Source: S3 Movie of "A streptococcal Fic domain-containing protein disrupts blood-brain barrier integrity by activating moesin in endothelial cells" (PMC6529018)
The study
This bacterium can cause meningitis. The authors study BifA, a bacterial protein with a Fic domain that is found in culture supernatants, and test what it does in mice and in cultured human brain microvascular endothelial cells (hBMEC), a model of the blood-brain barrier.

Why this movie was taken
It belongs to a live-imaging set in which hBMEC monolayers, grown 7-9 days to confluence, received purified BifA, BifA H247A or medium only (DMEM, mock). Here the protein is BifA H247A, with one amino acid substituted in the Fic domain; the same change removes catalytic activity in other Fic proteins. Final concentration 10 µg/ml, 37°C, 5% CO2. Single panel, 20× lens, greyscale; no fluorescent marker is mentioned. The red number at upper left is time in minutes according to the caption, running from 0 to 316; the methods give 30 s intervals for 300 min, so exact frame spacing is unsure. Scale bar 50 µm.

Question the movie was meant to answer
Does the appearance of the monolayer, including cell shape and contacts between neighbouring cells, change over time after BifA H247A is added, and if so when and where?

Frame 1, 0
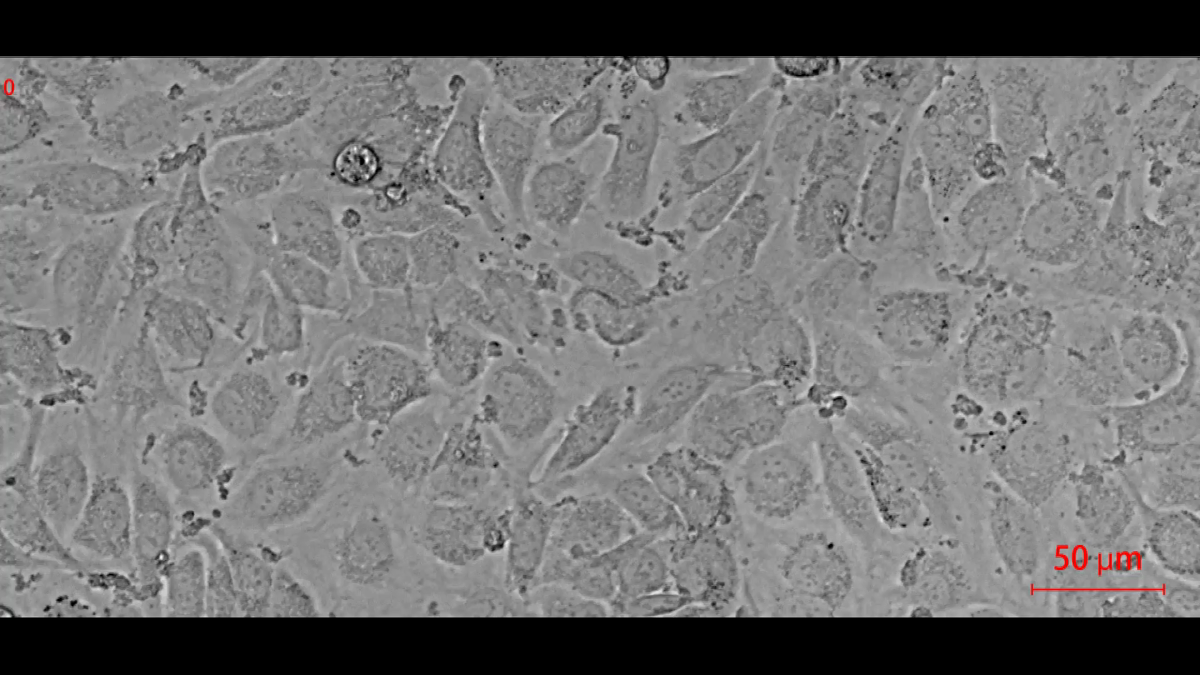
Brain microvascular endothelial cells line brain capillaries and form the blood-brain barrier. In the body they seal to their neighbours through tight junctions (claudin-5, occludin, ZO-1) and VE-cadherin adherens junctions anchored to actin, so a rise in actomyosin tension or loss of junction proteins can pull cells apart. Fic enzymes modify other proteins, often by transferring AMP from ATP; some act inside bacteria, while secreted ones such as VopS of Vibrio inactivate host Rho GTPases by AMPylation (PMC4177925). The H247A substitution probably disables BifA's catalysis, so this monolayer tests whether the protein still affects the cells without that activity.

At clock 0 the endothelial sheet is mostly spread and attached. Cells range from polygonal to spindle-shaped, with flat bodies, visible nuclei and granules, probably vesicles and other organelles, clustered around many of them. Neighbours abut along thin bright edges, as in the adjoining pair near the centre. Smooth areas between cell bodies could be thin lamellae or small gaps; unlabelled contrast cannot separate these, nor show whether junctions are sealed. One rounded, refractile, vacuole-filled cell is probably dying or detaching, though mitotic rounding is possible. Dark clumps on the sheet are probably remnants of dead cells. These features are present from the start, so they form the baseline rather than a response that developed during the movie.

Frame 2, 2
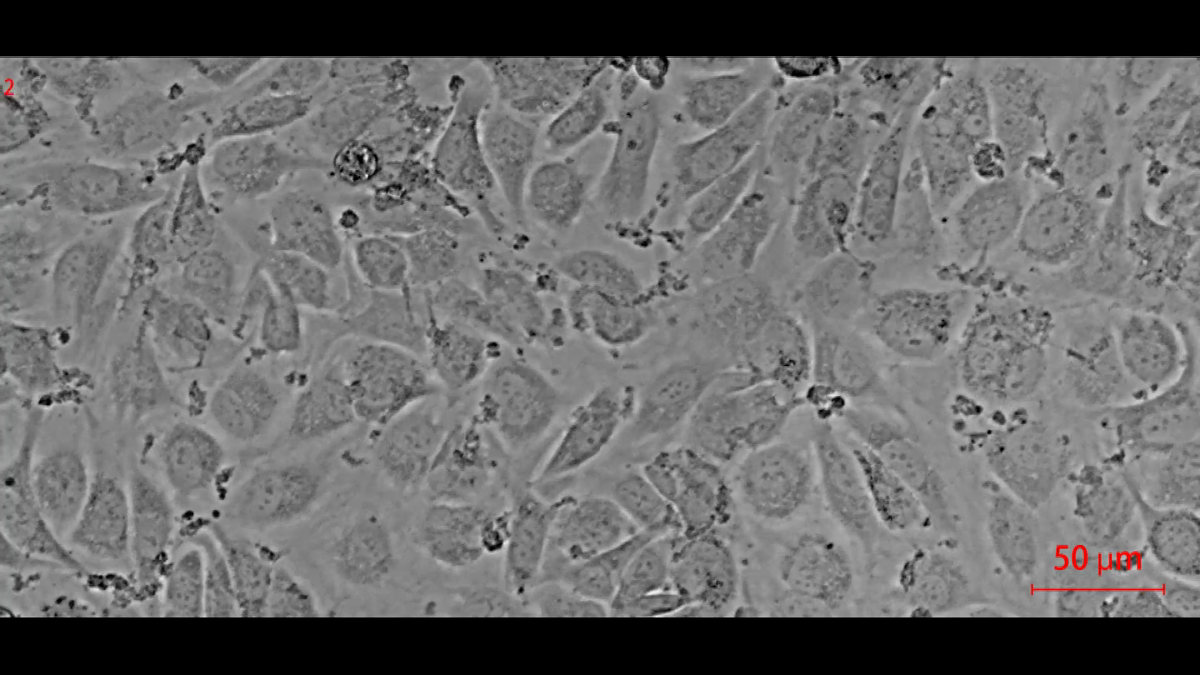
The endothelial sheet holds its shape and contacts over these first two minutes, so H247A has triggered no visible rapid contraction. The same polygonal and spindle-shaped cells stay spread in place. The adjoining pair still abuts along its shared edge, the curved pair near the centre stays pressed together, and the smooth areas between cell bodies have not widened. Cell margins and nucleoli look sharper and darker throughout the sheet at once, which fits a small focus shift rather than cells retracting or thickening.

In other endothelial work, fast agonists such as thrombin raise calcium and RhoA-driven myosin tension within minutes, with gaps following over minutes to tens of minutes. An effect that needs protein uptake or junction turnover would probably take longer, so this interval cannot yet show whether H247A is inactive. The rounded, vacuolated cell remains rounded and in place, neither dividing nor detaching, so its fate is still open.

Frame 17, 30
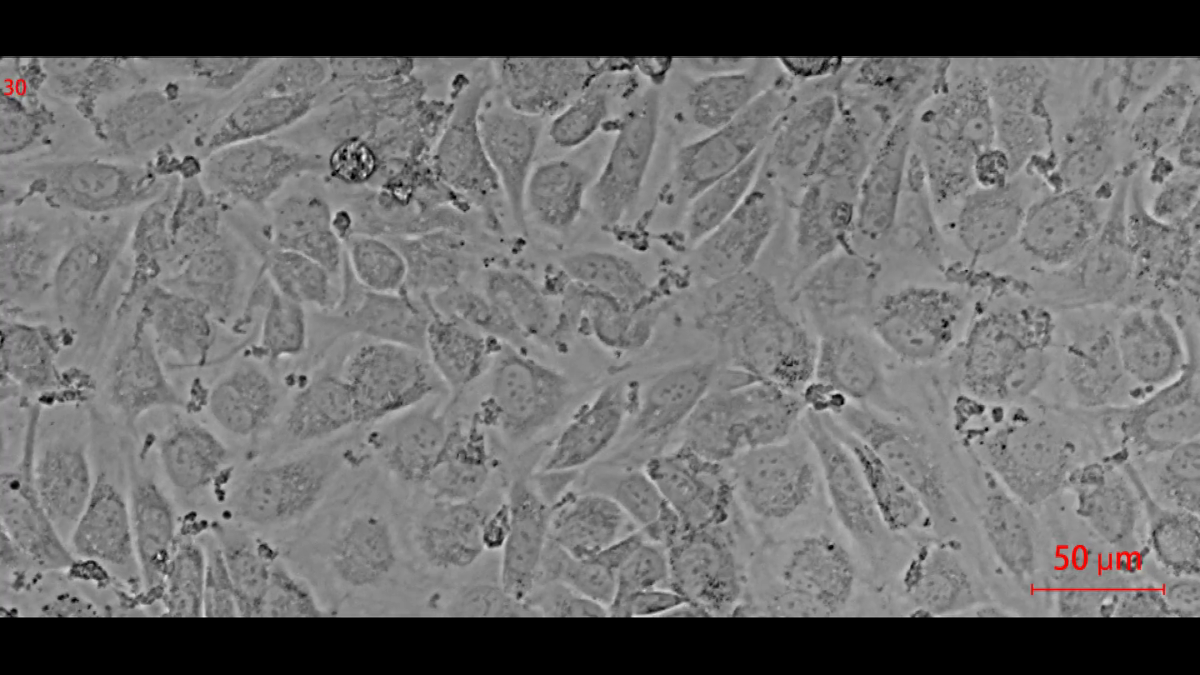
The endothelial sheet stays spread and connected through the first half hour, while individual cells slowly adjust their edges. The curved pair near the centre changes most clearly: the lower cell loses its tight crescent outline and its margin loosens, though it still touches its partner. Just below and to the side, a wedge-shaped cell draws out its lower end and a broader neighbour becomes more angular. These shifts build gradually and in different directions, which fits ordinary actin-driven protrusion and retraction within a crowded layer, probably with junctions remodelling as cells slide. Granules also rearrange around nuclei, consistent with ongoing organelle transport.

No collective shortening or spreading gap appears, so a thrombin-like contraction is now unlikely, although a slower response or leakage without shape change remains possible. The rounded, vacuolated cell has neither divided nor flattened, which favours dying over mitosis without settling it.

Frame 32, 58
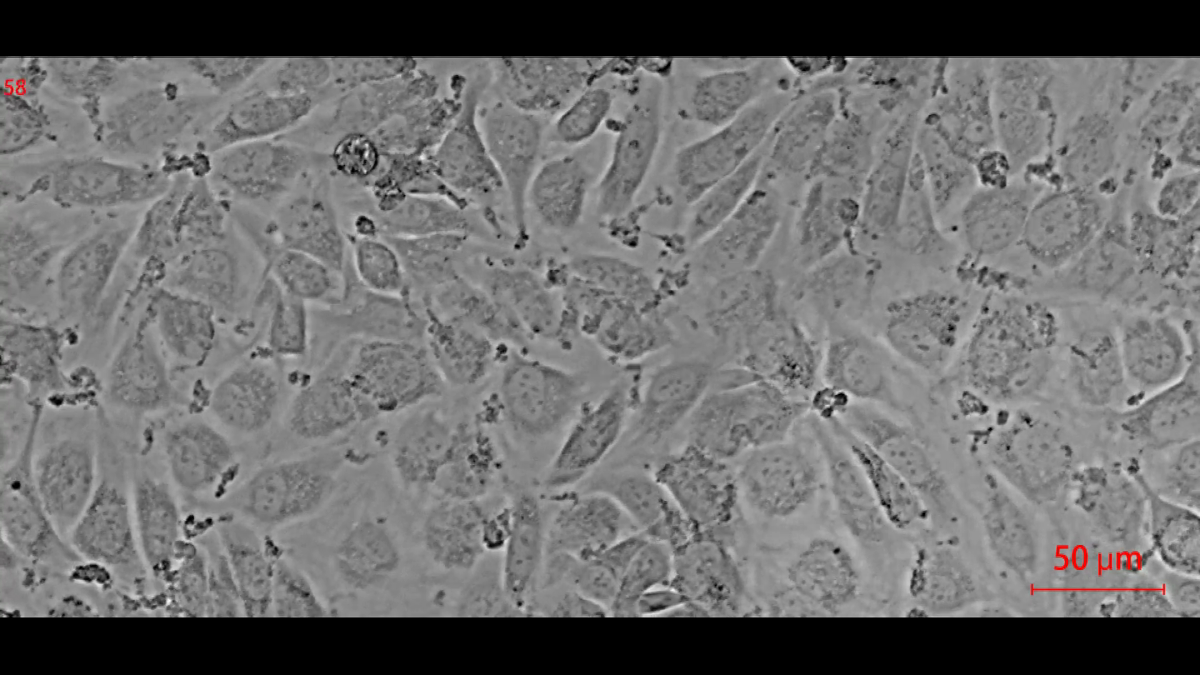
The endothelial sheet stays attached through the first hour, and at least one of its cells enters mitosis. A large, rounded cell at the side edge keeps a smooth, dark-rimmed centre to about 43 min; from about 50 min dark clumps show inside it, and by 56-58 they gather toward the middle. This fits chromosomes that condense, are freed as the nuclear envelope breaks down, and are then drawn together by spindle microtubules. The cell keeps a tapering process to its old attachment, so it has rounded without letting go.

The lower cell of the curved pair may be doing the same. Its granular centre has a sharp dark margin by 39 min, which disappears by 45, leaving a broad granular body pressed against its partner. Envelope breakdown is likely, but a brief contraction followed by spreading would also fit, since no chromosomes can be resolved here.

To one side of the pair, an oval cell slowly narrows and its outline sharpens, as does a spindle cell below, probably by modest local contraction. No gap spreads from any of these sites, so there is no sheet-wide response to H247A, though without the mock movie a mild effect cannot be excluded. The vacuolated cell is still round after almost an hour with no sign of dividing, which favours dying over mitosis.

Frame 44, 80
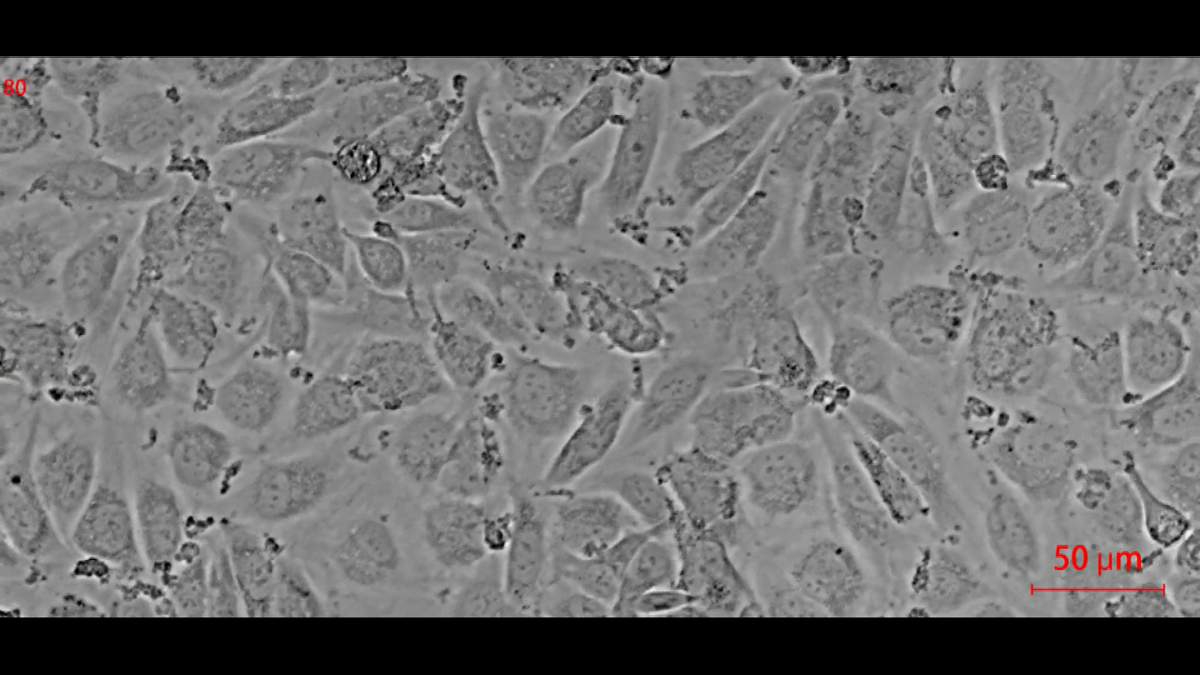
A cell at the side edge of the endothelial sheet divides. Its chromosomes line up as a straight bar across the rounded body from about 60 to 71 min, the bar separates into two at 73-75, and a furrow cuts the cell in two at 77-78. By 80 min one daughter is a small, bright-rimmed body on a long process that still reaches the old attachment, and the other is a compact body beside it at the limit of the field. Spindle pulling and a contractile actomyosin ring would produce this sequence, and its normal order and speed show that the division machinery works with H247A present.

The lower cell of the central pair tightens between 77 and 80 min into a narrow, sharp-edged oval, and dark material moves toward its two ends. This is probably anaphase, as chromosomes are pulled apart before the cell cleaves.

Near the top of the sheet, another cell loses its long tail and shortens, as a migrating cell does when its rear detaches, while the oval cell that had narrowed becomes broader. Neighbours of the dividing cells stay spread, so these are local events rather than a coordinated H247A response, though sporadic toxicity is not excluded. The vacuolated cell remains round.

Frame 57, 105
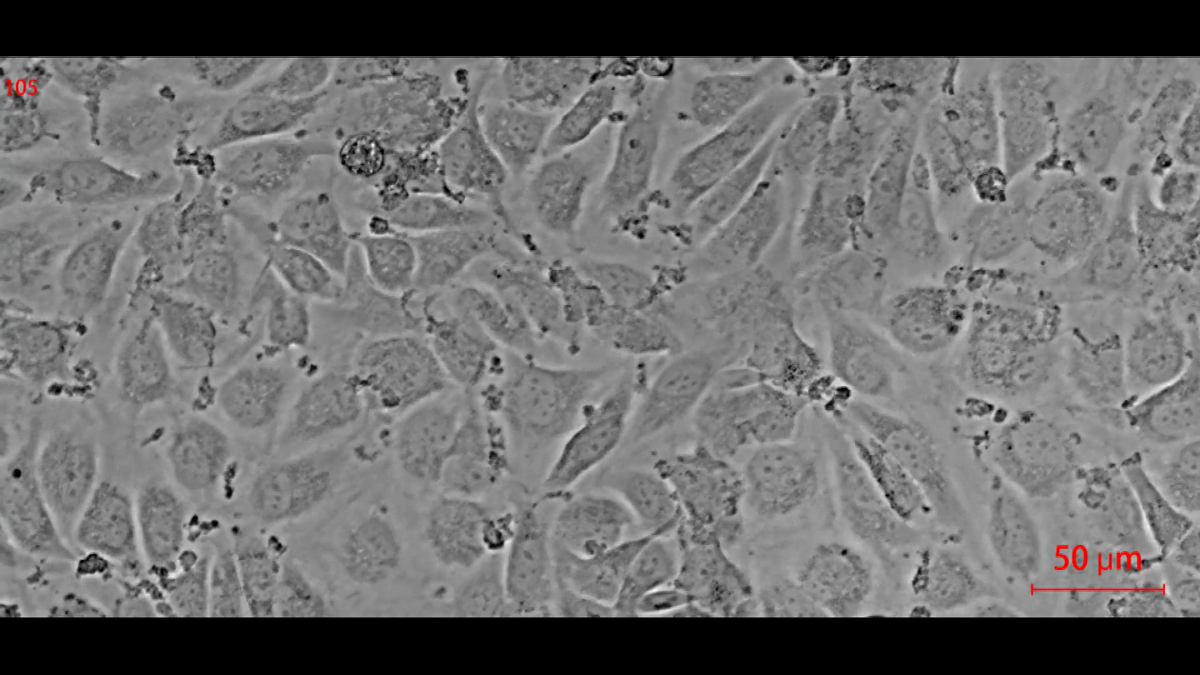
The second division finishes near the centre, and the daughters of both divisions flatten back into the endothelial sheet. The lower cell of the central pair narrows at its middle at 82 min and by 84 is two rounded bodies, one under the upper partner and one among the dark remnants beside it. Both lose their rounded outlines from 86-88 and lie flat and granular by about 93-97. Nuclear envelopes are probably re-forming as mitotic tension falls and adhesions to the substrate rebuild.

At the side edge, the tethered daughter stays compact at first, then opens from about 88 min and is a flatter, angular cell by 105, still touching its sister along a bright boundary. The old process widens as it spreads, so the mother's retained attachment probably guides where the daughter re-adheres. The adhesion and actin machinery needed for respreading therefore works with H247A present.

Elsewhere, the oval cell becomes rounder as a bright margin sharpens between it and its neighbour from about 93 min. This probably reflects steeper cell edges and local contact remodelling, though a narrow gap is possible. The vacuolated cell stays round. No collective retraction emerges, but unlabelled contrast cannot test barrier leakage.

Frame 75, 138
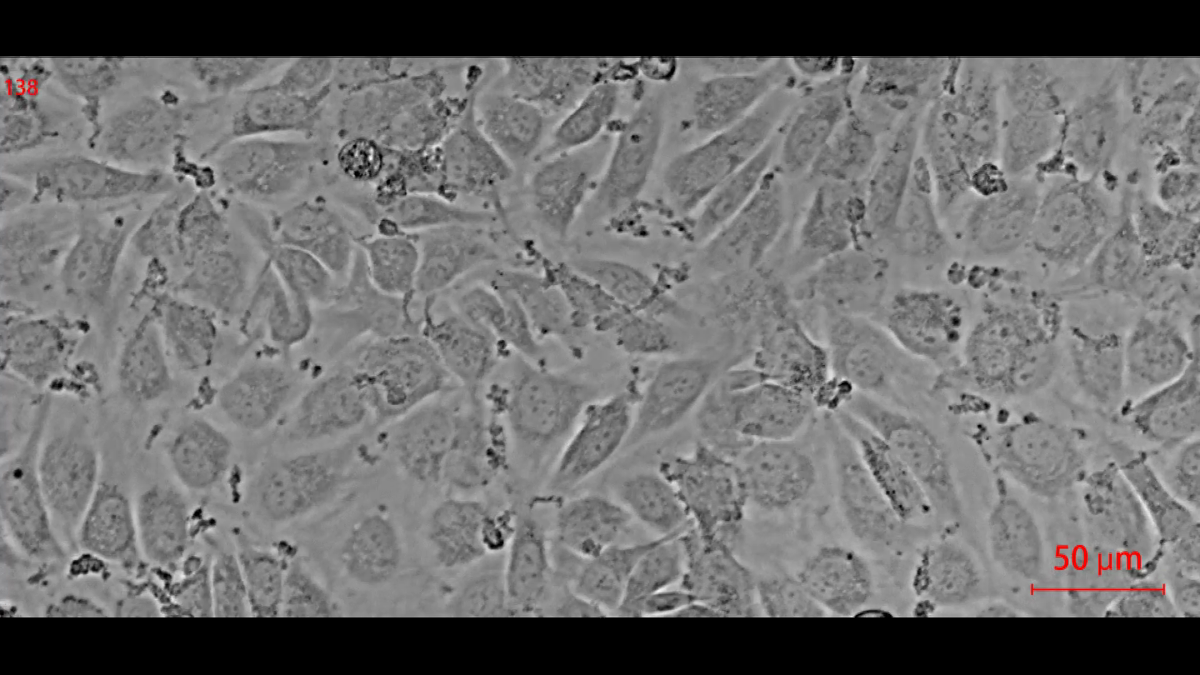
The endothelial sheet stays attached through 138 min, and its remodelling remains cell by cell. Beside the dark remnants where several cells converge, a broad granular cell gathers into a compact oval from about 116 to 121 min, with a sharper edge facing its round neighbour. It stays that way while the cells around it remain spread, so a local rise in actomyosin tension is more likely than a signal passing through the sheet.

Elsewhere, a small cell stretches into a teardrop by 116 min and lies alongside a spindle-shaped neighbour, probably by actin-driven protrusion along the contact. Near the upper edge, a long cell shortens and its lower margin brightens by 127 min, probably as its trailing end detaches. In contrast, the dark, narrow spindle cell broadens, consistent with relaxation.

These opposing changes continue the earlier pattern, with no spreading gap or progressive loss of cells. The vacuolated cell remains round. Protein-specific effects still require the mock comparison, and barrier leakage remains untested.

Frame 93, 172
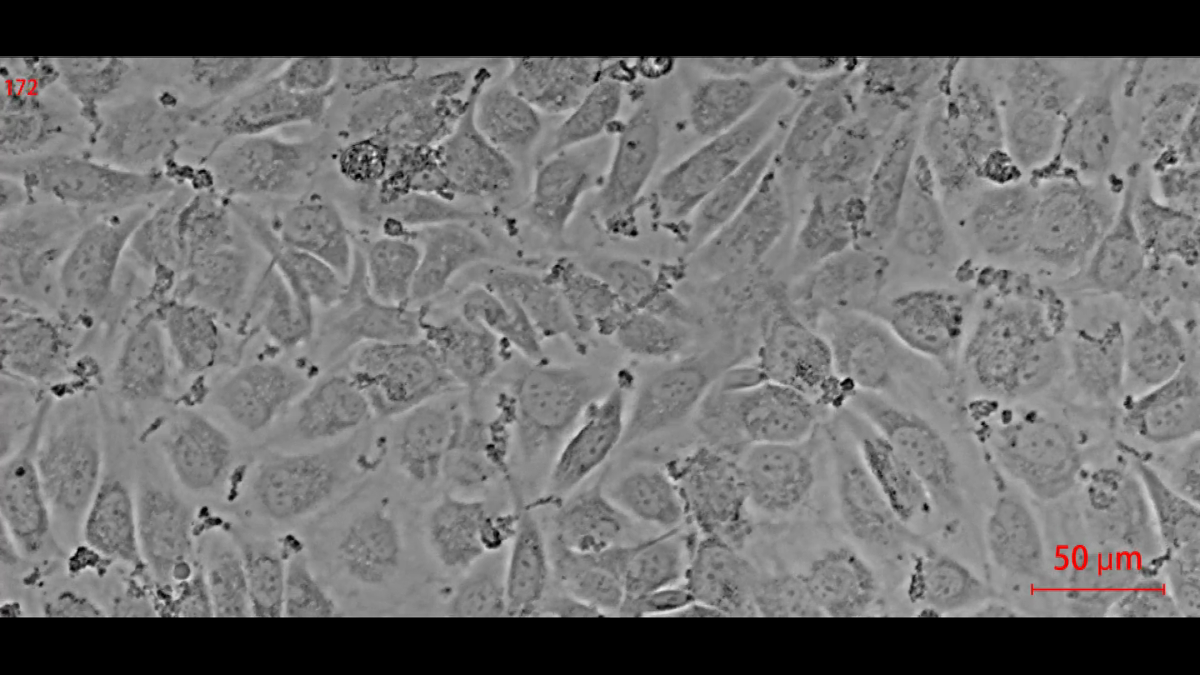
The endothelial sheet goes on remodelling one cell at a time, and the rounded, vacuolated cell still holds its shape. Its outline stays circular and about 17 µm across through 172 min, with dark granules shifting inside it and remnants pressed against one side. After nearly three hours without dividing, spreading or bursting, a dead or arrested cell that remains stuck to the sheet is likely, though no viability marker confirms it. It was abnormal at time 0, so its state cannot be attributed to H247A.

Among living cells, the granular cell beside the large, rounder one draws into a compact wedge. Its lower margin sharpens, and from about 155-161 min a bright seam stands out along the contact. Local actomyosin tension is probably thickening the cell and steepening its edge; a narrow gap is possible, but the large neighbour stays spread. The dark spindle cell instead extends a thin upper process by 161 min, probably by actin-driven protrusion.

The daughters of the central division stay flat and granular in their places. The sheet still shows no spreading retraction nearly three hours in, although leakage and mild effects remain untested here.

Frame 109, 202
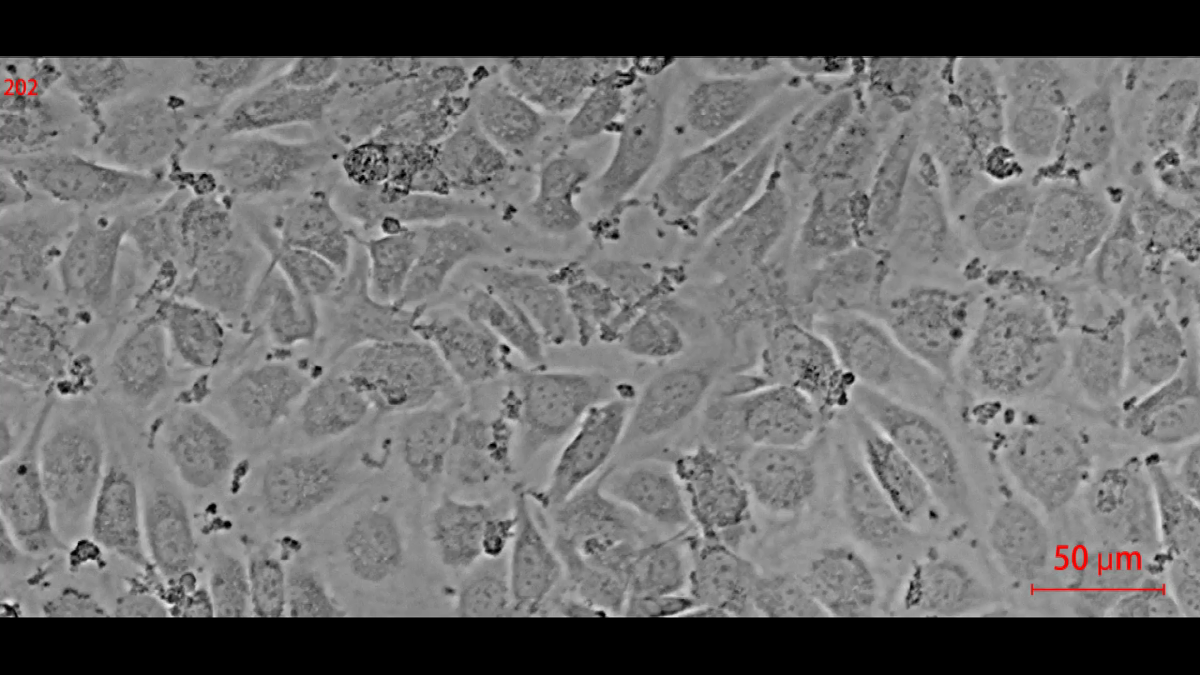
The endothelial sheet keeps remodelling cell by cell past 200 min, and some earlier contractions now reverse. The granular cell that had drawn into a wedge loosens by 181 min and stays broader, so its shortening was not terminal; myosin tension probably fell while its adhesions held.

Near the upper centre, a teardrop-shaped cell shortens from about 181 min and develops a deepening waist. Its side margin probably pulls inward between attachments that still hold at each end. Early cytokinesis could also make a waist, but the cell did not round first and no separate daughters appear. Below it, an angular cell narrows beside its spread neighbour, and by 202 min an oval cell becomes more compact and sharply edged. The curled cell of the central pair straightens against its partner.

These scattered, opposing changes still do not look like a shared H247A response, although leakage remains untested.

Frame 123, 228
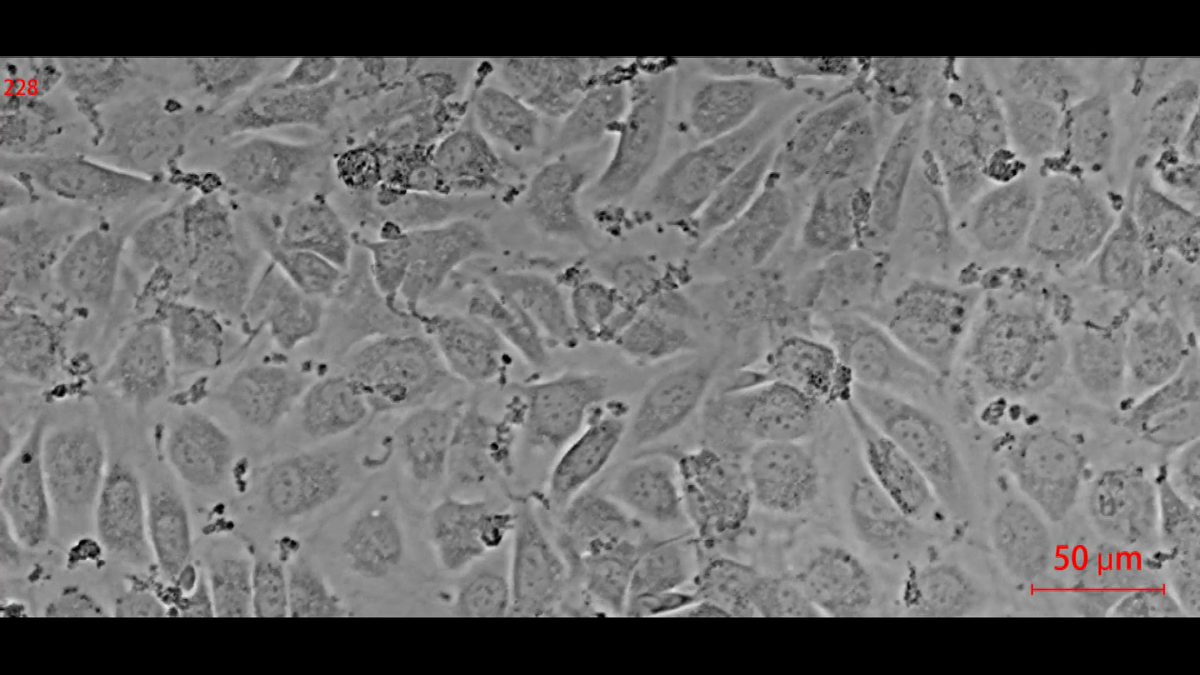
The endothelial sheet still balances local contraction with respreading. The waisted cell near the upper centre stays pinched to about 211 min, bends into a crescent by 215-218, then fills in its concave side and is broad and undivided at 228. With a single nucleus in its upper half, cytokinesis is unlikely; a tensed margin between two attachments that then relaxed fits better, probably followed by actin-driven protrusion.

The compact oval cell below also broadens and its edges soften. The small cell among the dark remnants, one of the two daughters of the central division, instead gathers into a rounder, sharply outlined body by 224-228. It divided only about 140 min ago, so a new mitosis is very unlikely; rising actomyosin tension is probable, and early rounding before death is possible. The granular cell where several cells converge also tightens again.

Neighbours of these contracting cells stay spread. Nearly four hours after H247A, there is still no shared direction of change or widening gap, although unlabelled contrast cannot show whether junctions are sealed.

